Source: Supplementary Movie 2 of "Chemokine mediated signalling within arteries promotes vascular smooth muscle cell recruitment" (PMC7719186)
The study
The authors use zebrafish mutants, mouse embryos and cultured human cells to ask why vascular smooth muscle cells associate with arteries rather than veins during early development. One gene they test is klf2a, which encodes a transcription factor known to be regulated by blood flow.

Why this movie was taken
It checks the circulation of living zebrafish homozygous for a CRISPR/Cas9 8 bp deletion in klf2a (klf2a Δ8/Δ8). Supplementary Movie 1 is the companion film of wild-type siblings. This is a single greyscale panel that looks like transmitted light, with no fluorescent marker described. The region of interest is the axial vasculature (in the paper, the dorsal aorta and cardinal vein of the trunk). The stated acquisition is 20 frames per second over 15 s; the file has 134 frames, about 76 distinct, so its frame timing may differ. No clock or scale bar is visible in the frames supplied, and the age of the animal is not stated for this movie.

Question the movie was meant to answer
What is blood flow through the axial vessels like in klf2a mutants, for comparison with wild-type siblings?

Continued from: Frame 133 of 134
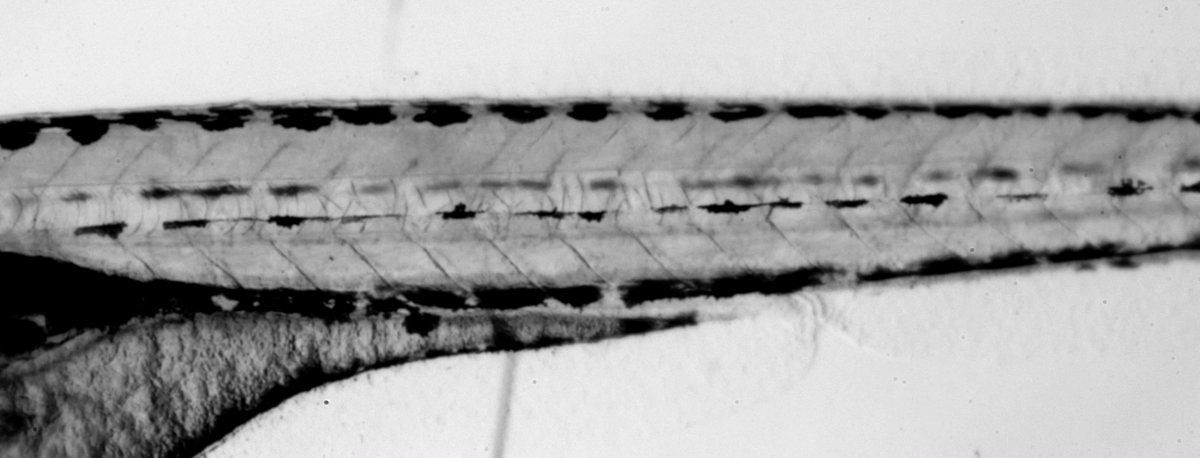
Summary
The heart, outside the field, drives blood tailward through the dorsal aorta beneath the notochord, and the cardinal vein returns it. Endothelial cells sense the resulting shear, which in other work raises klf2a expression. Frame numbers are used here because many frames repeat and real time between images is uncertain.

In this klf2a mutant, red cells moved tailward in the aorta and headward in the vein. The aorta moved at first, slowed around frames 6–8, surged around frames 9–12, slowed by frame 13 and surged again behind the vent by frame 15. The vein moved much more evenly, about a tenth of a muscle segment per image. After about frame 15 displacement per image rose in both vessels, so the images are probably farther apart there. A pale, cell-poor stretch travelled headward in the vein over frames 38–80 and a denser one over frames 99–117. Dark clumps travelled tailward in the aorta behind the vent through most of the movie.

Fine segmental vessels between the muscle blocks also carried blood: of eleven examined, five carried cells dorsally and four ventrally, with two unclear. The septa stayed within a fraction of a cell's length. Neither axial vessel visibly swelled, and no stationary pool formed.

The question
The movie answers it qualitatively. Blood flow through both axial vessels is present, in the normal directions, in this mutant. The aorta is pulsatile in frames 1–15, with a cycle of about five to eight images. At the stated 20 images per second that is roughly 2.5–4 beats per second, but the time base is uncertain. Later images are too unevenly spaced to follow beats. Venous return matters here, because the study was later summarised as showing that klf2a keeps smooth muscle from associating with the vein (PMC11236418). Loss of venous flow is not a simple explanation for a change there.

The wild-type companion fish also has flow in the aorta, vein and segmental vessels. Its aortic stream looks wider and darker, and its venous cells move slightly farther per image early on. These are single fish with different focus and uncertain timing, so gross flow is alike but equal speed or shear is not shown.

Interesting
First, the mutant's aortic stream is paler and narrower than its companion's, by roughly a third in moving width. Fewer circulating red cells, a narrower vessel or a different focal plane could cause this. Confidence that the images differ is high; that the mutation causes it is low. Count gata1-reporter red cells and measure vessel diameter in several stage-matched mutants and siblings.

Second, the mutant keeps a strongly pulsatile artery and a smoother vein. Confidence is moderate, because only about one cycle is well sampled. High-speed imaging with simultaneous heart recording would measure pulse shape and shear. Another klf2a mutant line had normal heart rate and aortic velocity, and klf2b knockdown in it uncovered no defect (PMC4624238), so compensation by klf2b should be tested with stable double mutants rather than assumed; the deletion might also leave some function.

Third, a small pale gap in the ventral pigment, near the front of the yolk extension, widened by about 40 per cent, mainly over frames 45–71, and stayed wide while a neighbouring gap did not change. Gut movement beneath the pigment, or pigment shifting within a melanophore, might cause this. Confidence in the change is good and in the cause low. Longer recordings focused on the gut and pigment would distinguish these.

